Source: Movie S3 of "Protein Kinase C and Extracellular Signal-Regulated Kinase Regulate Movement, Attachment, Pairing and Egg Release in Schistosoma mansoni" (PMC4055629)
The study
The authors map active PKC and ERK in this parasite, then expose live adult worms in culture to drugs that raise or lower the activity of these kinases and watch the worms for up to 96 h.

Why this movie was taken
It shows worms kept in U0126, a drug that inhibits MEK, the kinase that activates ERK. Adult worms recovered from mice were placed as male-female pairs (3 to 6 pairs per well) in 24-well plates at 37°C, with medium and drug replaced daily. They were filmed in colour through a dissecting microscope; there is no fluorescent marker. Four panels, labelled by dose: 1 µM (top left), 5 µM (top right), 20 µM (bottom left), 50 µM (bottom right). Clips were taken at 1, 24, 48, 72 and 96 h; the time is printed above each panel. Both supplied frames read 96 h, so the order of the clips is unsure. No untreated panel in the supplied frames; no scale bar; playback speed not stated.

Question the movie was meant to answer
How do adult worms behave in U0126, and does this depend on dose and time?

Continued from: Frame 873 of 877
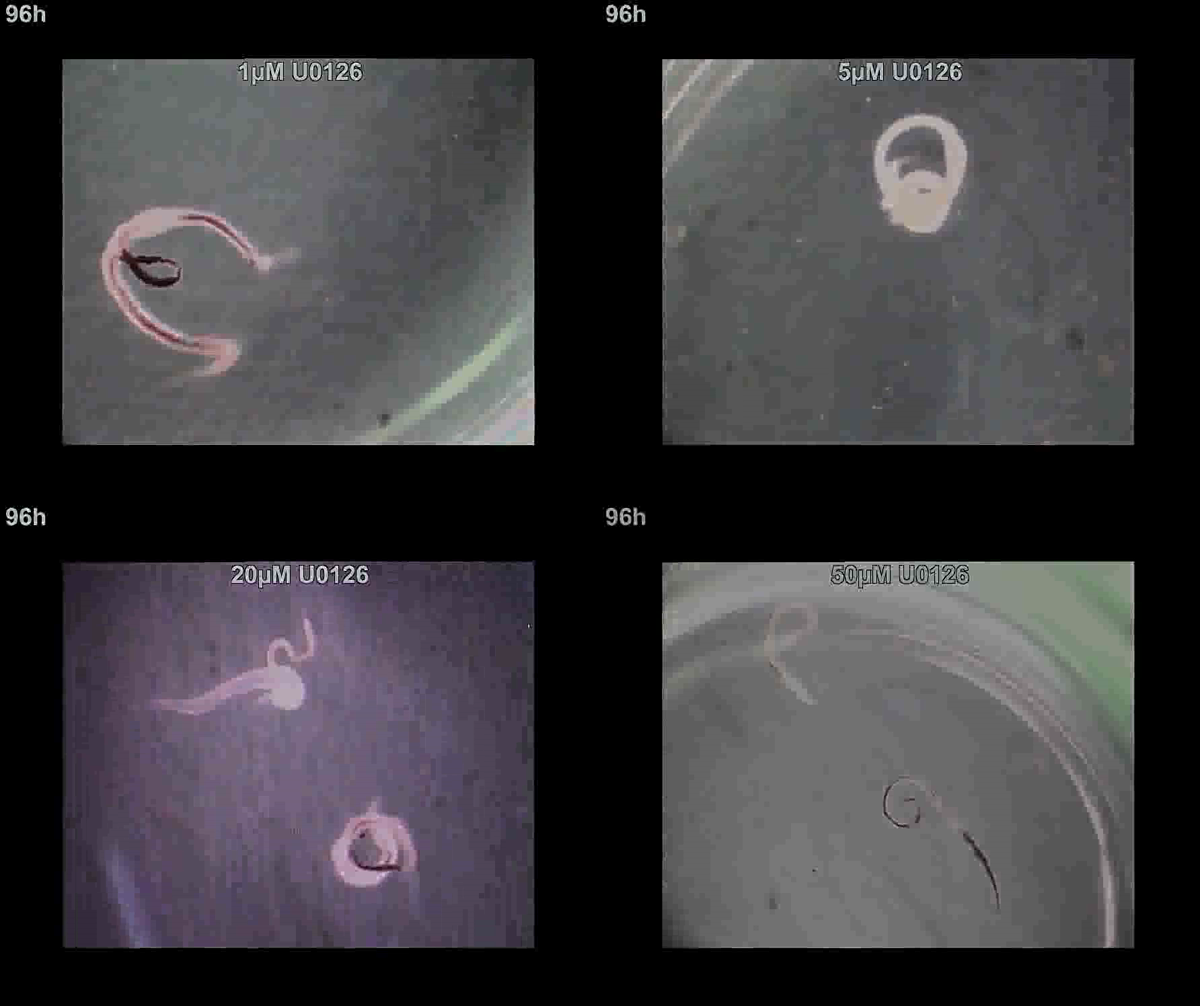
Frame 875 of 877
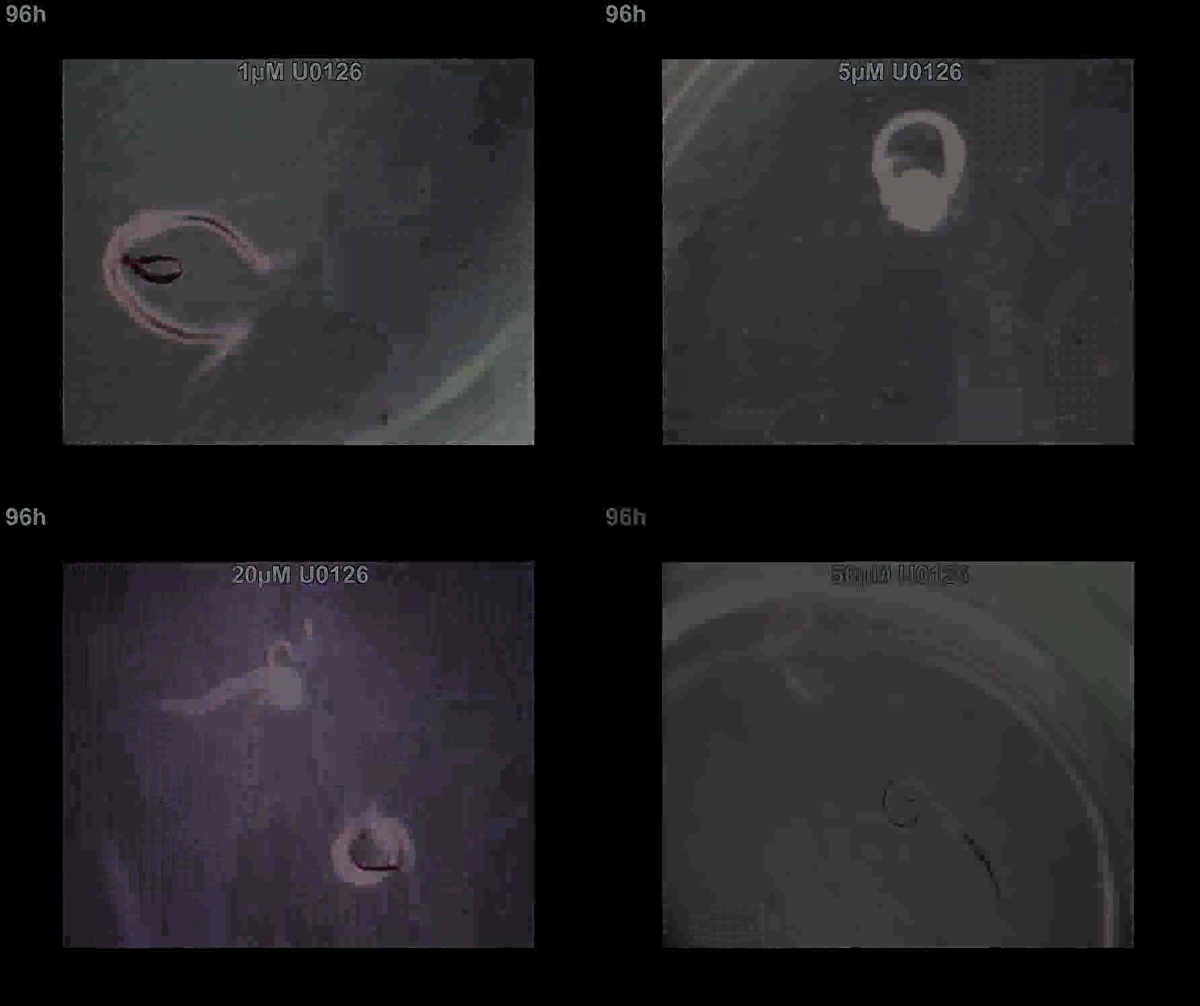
At 96 h in 1 µM, the male is still moving the same free end while keeping his mate. The end swings slightly further inward, and its folded-back tip thins into a slender taper, probably as longitudinal muscle relaxes and circular muscle squeezes the tip longer, although the fade-out makes its width uncertain. His opposite end stays nearly in place. The female's exposed loop narrows a little but remains joined, with her dark body still visible inside him on both sides, so his canal keeps its hold through this small movement too.

At 5 µM, the male keeps his compact arch and knot; the spiral's inner edges are lost in the fade, so further winding cannot be claimed. The 20 µM worms hold their postures. At 50 µM, the female keeps her spiral and the male, now barely visible, remains apart. This brief stillness adds nothing about lost motility or whether ERK inhibition caused the separation.

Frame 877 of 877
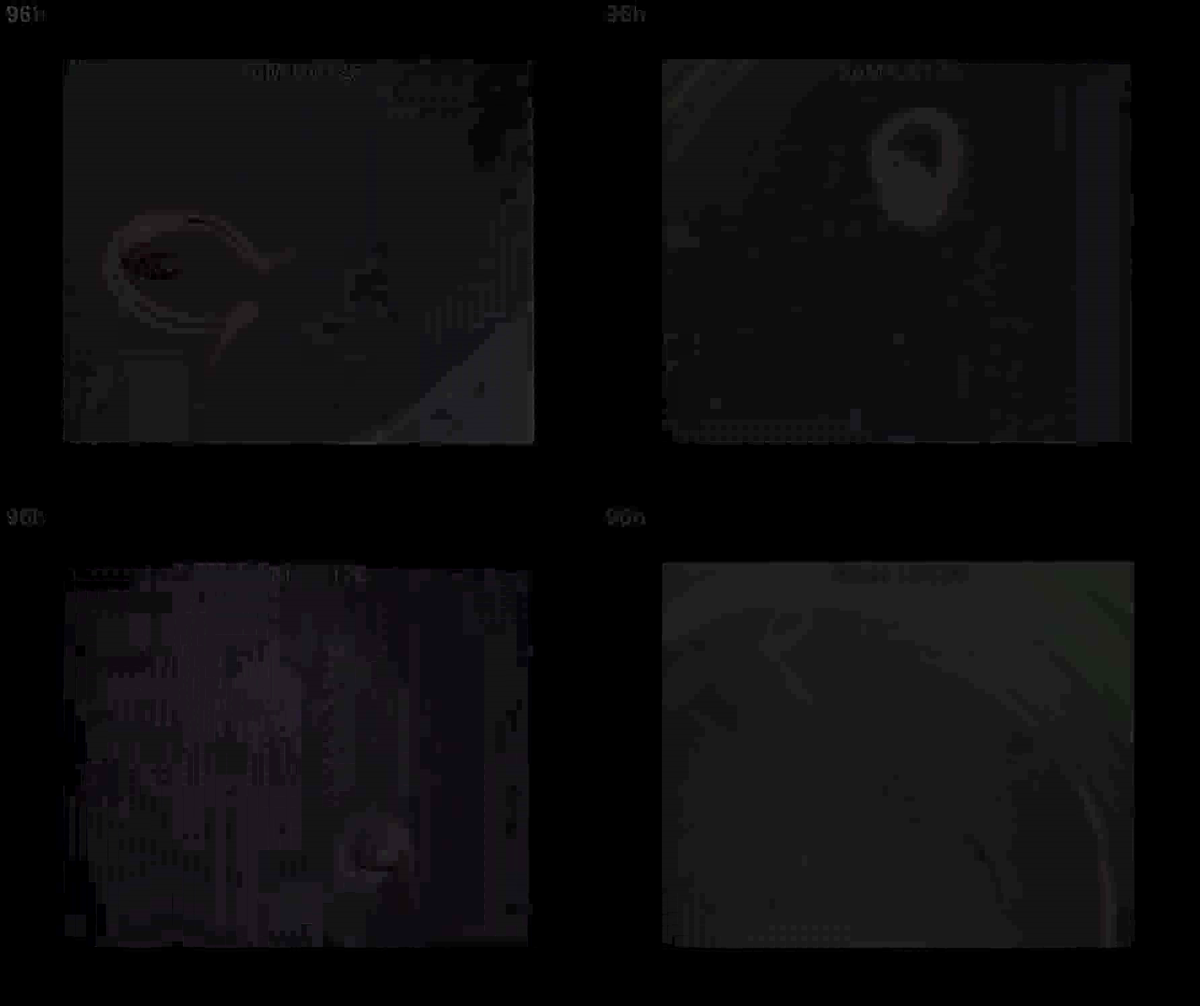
No worm visibly changes its behaviour in this last interval: the clip has almost faded out, so lost detail cannot be read as relaxation, stillness or death. At 1 µM, the male keeps his open arch and the female's dark loop still lies against his inner side, consistent with his canal holding her to the end. At 5 µM, the male stays bunched. At 50 µM, the hooked male and the dark part of the female remain well apart, while the fade hides her spiral. The upper 20 µM worm can no longer be resolved.

Across the movie, worms at every dose still bend at 96 h, while separated partners recur at 50 µM from 1 h onward. U0126 therefore probably affects pairing or posture more than basic muscle contraction, if it acts here at all. Few worms, changing individuals and no untreated panel leave dose dependence and ERK's role unproven.

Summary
Adult *S. mansoni* couples stay together because the male's muscular body folds around the female, while his suckers can anchor him as both partners bend, lengthen and shorten. U0126 should lower ERK activity by blocking MEK, and in other work 10 µM held down stimulated ERK activity in adult worm tegument (PMC10522684), but no signal here reports it. At 1 h worms at every dose bent their bodies; at 50 µM the male tightened and loosened a coil while the female moved outside his canal. At 24 h a 1 µM male curled and extended while holding his mate, whereas at 50 µM a male's end and a female's front came almost tip to tip and withdrew without pairing. At 48 h movement persisted at all doses, and a probable unpaired female appeared at 20 µM. At 72 h males and females at 50 µM lay largely apart, the females shifting only slowly. At 96 h worms at every dose still moved; the 1 µM couple stayed joined through a fast whole-body sweep, and the male and female in view at 50 µM were unpaired.

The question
Partly. Worms keep working muscle through 96 h at 1 to 50 µM, so U0126 did not cause general paralysis. Separation was most consistent at 50 µM (frames 175, 179, 529, 809), while a 1 µM couple clearly held at 1, 24, 72 and 96 h (frames 115, 179, 529, 809). In the study's separate untreated film, couples in view are joined at 1, 48, 72 and 96 h, often with one end of the female protruding, so protrusion is normal but the free females at 50 µM are not matched there. This suggests that pairing weakens at high dose. A graded response is not shown: 20 µM probably had an unpaired female at 48 h (frame 525), and some pale worms at 5 and 20 µM may have been holding females. Time dependence is also weak: separation was present at 1 h, and the study's 30 min film at 50 µM already shows tightly coiled males and a female largely outside them. Few worms, changing individuals and possible off-target effects leave ERK's role unproven.

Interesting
1. At 1 µM and 96 h, the female's midbody looped out while the male apparently held her on both sides, even through a fast sweep (frames 809, 811, 869). The canal may grip in independently controlled segments. The loop is clear; local control is a guess. Close-up filming of treated and untreated couples, with muscle and nerve staining, would test it.

2. At 50 µM and 96 h, the separated female's spiral barely changed while her dark end abruptly shortened, flipped its hook and straightened (frames 703, 809). Her body regions may be driven separately, or one part may be in sustained contraction. I am fairly sure of the difference, not the cause. Touching each region, or applying serotonin or a muscle relaxant, could separate these.

3. Coiling and separation at 50 µM come within 30 to 60 min and the coil is actively rewound (frames 115, 351). That is fast for a transcriptional effect. In rat neurons U0126 blocks voltage-gated potassium channels at about 10 to 20 µM, while the unrelated MEK inhibitor PD98059 does not (PMC5995919), so a similar action on worm nerve or muscle is possible. It is a guess for schistosomes. Comparing PD98059 and U0126 on couples, with ERK activity measured in the same worms, would test it.

